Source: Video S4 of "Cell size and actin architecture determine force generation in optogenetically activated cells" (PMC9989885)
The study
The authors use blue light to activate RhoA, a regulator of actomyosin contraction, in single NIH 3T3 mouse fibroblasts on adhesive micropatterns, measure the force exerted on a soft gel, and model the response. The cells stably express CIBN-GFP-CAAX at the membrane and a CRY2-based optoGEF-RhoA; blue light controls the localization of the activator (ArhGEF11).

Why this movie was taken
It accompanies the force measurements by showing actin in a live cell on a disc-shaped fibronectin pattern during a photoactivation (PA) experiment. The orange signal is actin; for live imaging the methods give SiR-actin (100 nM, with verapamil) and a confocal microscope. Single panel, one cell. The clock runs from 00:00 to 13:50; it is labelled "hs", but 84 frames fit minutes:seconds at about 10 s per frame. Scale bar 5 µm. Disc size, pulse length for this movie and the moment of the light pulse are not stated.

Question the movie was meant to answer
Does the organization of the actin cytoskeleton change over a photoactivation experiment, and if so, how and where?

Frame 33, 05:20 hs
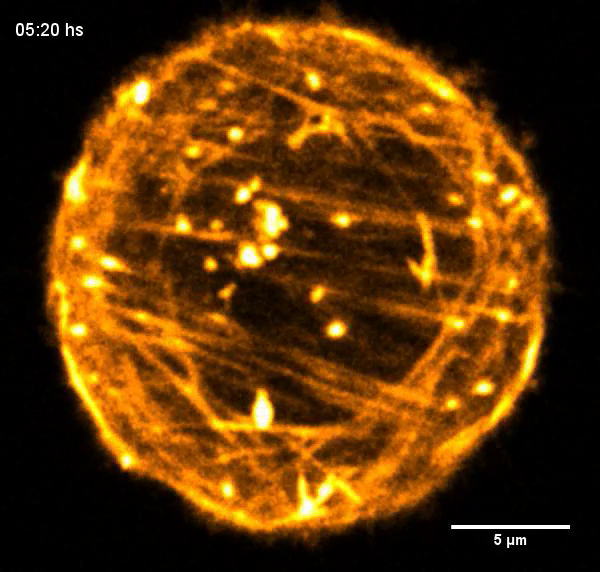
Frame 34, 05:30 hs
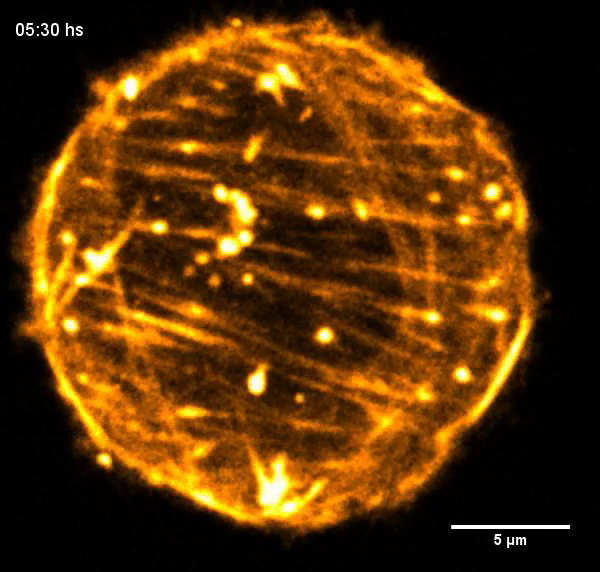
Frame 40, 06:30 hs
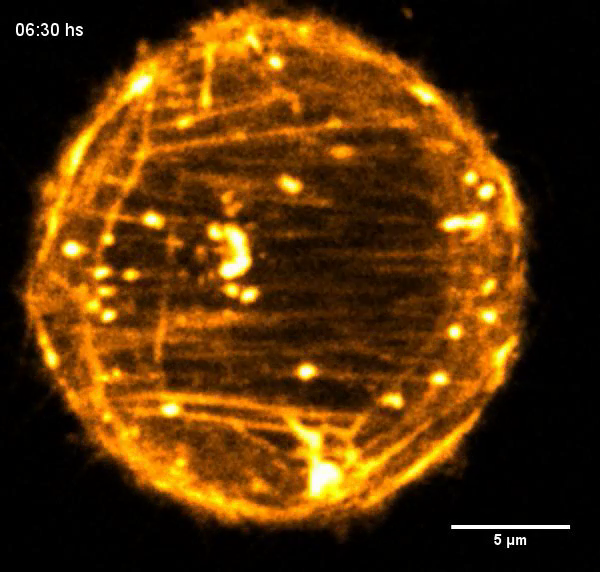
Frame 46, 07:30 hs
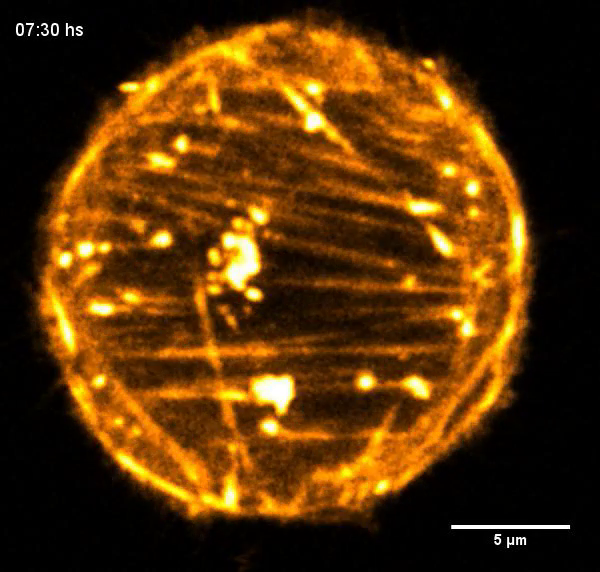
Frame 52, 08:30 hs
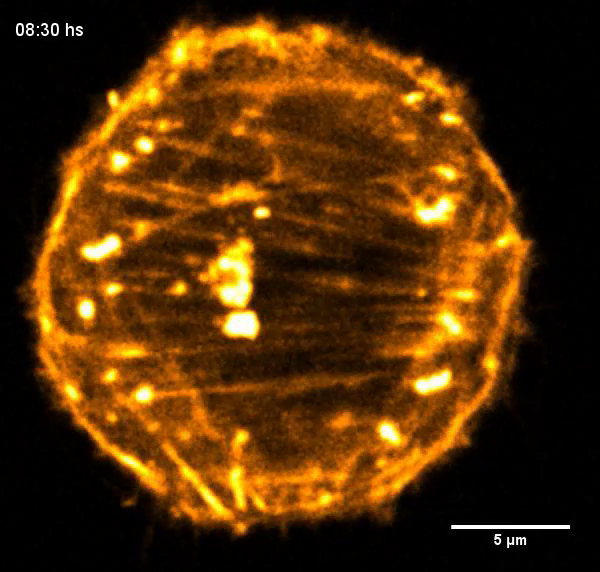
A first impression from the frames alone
The central cluster could be a microtubule-organized collection site, not only a contractile focus. Seen: bodies reach this one off-center place from several directions, often without bending the fibers they cross. The cluster passes through a crescent, a lobed ring and a compact mass, and lies beside a dark zone at 05:20-08:30. Established: dynein can carry aggregates and vesicles to the microtubule-organizing center, often next to the nucleus, to form an aggresome. Inference: the dark zone may be the nucleus and the cluster may surround the centrosome or Golgi. That would explain one-way delivery across an undeflected array without the separate contractile mesh proposed in the notes. The slow, pausing motion still permits contractile flow, and neither nucleus nor centrosome is labelled.

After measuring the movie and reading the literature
Actin lumps gather at one central spot
In one dye-stained cell, about ten bright actin lumps were tracked joining a single clump near the middle and none leaving it; the lumps resemble a known side effect of the dye, and the movie cannot show what carries them.

What the idea needs was not available: no nuclear, centrosome or microtubule label, no drug, no other actin probe and only one cell with the cluster. The microtubule interpretation is therefore untested.

The cluster itself is real. Puncta gather near the middle of the cell by frame 23 and the group lasts to frame 84, passing from crescent to lobed ring to compact mass and staying 1.6-2.9 um from the cell centroid. Of 154-159 tracked bodies, 9-11 joined it and 0 left; the same test at positions rotated 90-270 degrees gave 0-2 arrivals and 0-5 departures. Some tracks are fragments of one large body, so about 8-10 are independent.

Several measurements narrow the first reader's account. Eight of 11 arrivals come from below or lower left, and none from the right. Only 11 of 39 nearby tracks arrive, and average approach is zero, so the site is not a general sink. Early arrivals include two groups merging. The dark zone moves around the cluster and cannot stand for the nucleus.

Dye-promoted aggregation is the most economical account of the bodies. The cell was stained with 100 nM SiR-actin plus verapamil overnight. SiR-actin is reported to aggregate F-actin from 0.1 uM, with verapamil adding intracellular aggregation. Bodies are absent at first, increase as signal triples and several emerge from collapsing arcs or meshes. Against this, the one other live-actin cell has few weak puncta and no cluster, and overnight staining does not itself explain the later signal rise.

As for the carrier, approaching bodies moved with nearby actin texture in the 49 of 91 steps where it could be matched well (correlation 0.60; 0.20 over all 91). This leans toward contractile flow, but neighbouring bodies may contaminate it, and body-to-body coherence is low. Wandering with sticking also remains possible.

The clock limits all speed arguments. Fibres change so much between frames that 10 min per frame is likelier than 10 s, but this is inferred; at that spacing fast motor runs are invisible.

The source's Figures 1-4 and S1 show no such time course, and the text passages read do not mention the bodies. The actin remodelling seen here sits uneasily with the sentence citing this video. A centrosome label, nocodazole against blebbistatin, and a non-jasplakinolide probe would decide.

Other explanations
CARRIER, all untested:
1. Contractile arc or cortical flow, about 0.5. For: bodies form on arcs and meshes and move inward after collapse; while approaching, arriving bodies move with surrounding texture: correlation 0.60 where the texture match was good (49 of 91 steps; shuffle 95% limit 0.16), against 0.34 for other bodies. Against: only 0.20 over all 91 steps; neighbouring bodies can lie in the same window; the injected-shift control (91 of 91) used the same frame and so was easy; body-to-body correlation in noisier tracking is only 0.20 within 1.5 um and 0.04 at 1.5-3 um.
2. Microtubule/dynein delivery to the centrosome (first reader), about 0.2. For: persistent site near the centre, no departures. Against: wandering dark zone, co-motion with actin texture. Not bending crossed fibres says little without height information.
3. Wandering plus sticking, about 0.25. For: zero mean approach, only 11 of 39 nearby tracks arrive. Against: arrivals depend on the real site.
CAUSE: RhoA activation alone, about 0.1: no pulse time is given and bodies persist. Dye-filled endosomes or lysosomes, about 0.1: not excluded, though several bodies emerge from filaments. Display or focus artefact only, below 0.05.

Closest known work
Nearest opened: PMC12684325. Same: SiR-actin from 0.1 uM gives bright F-actin aggregates; verapamil adds intracellular aggregation. Differs: HeLa and U-2 OS, and the passages read do not follow gathering at one site. Left as new: only the live, one-way gathering in one micropatterned 3T3 cell.
PMC6611809 (opened): another F-actin stabiliser, miuraenamide A, gives actin clusters in HUVEC at 30 nM and perinuclear aggregates at 100 nM after 1 h; fixed cells.
PMC4714978 (opened): arcs flow inward and fuse; background for the contractile rival, no aggregates.
PMC7573105 (opened with keywords): actin aggresomes (Hirano bodies); only the title block was returned.
PMC1090566, PMC9033585 (abstracts only): microtubule-dependent collection at, or growth from a ring around, the centrosome; not actin.
Memory leads, unread: Lazaro-Dieguez 2008 (jasplakinolide F-actin aggresome); Lee, Shelden and Knecht 1998 (seen only as a citation).

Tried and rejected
Permissive tracker (441 tracks) was polluted by fibres and noise. Mean radial approach failed to show a sink. A fixed dark nucleus beside the cluster was not supported. Texture co-motion was run as the missing flow test; suggestive but possibly contaminated by neighbouring bodies. The scale bar gives a 20-21 um cell, smaller than the 25 um of the smallest stated disc, so distances and speeds may be off. The clock could not be settled. Searches found no open paper on a jasplakinolide actin aggresome.

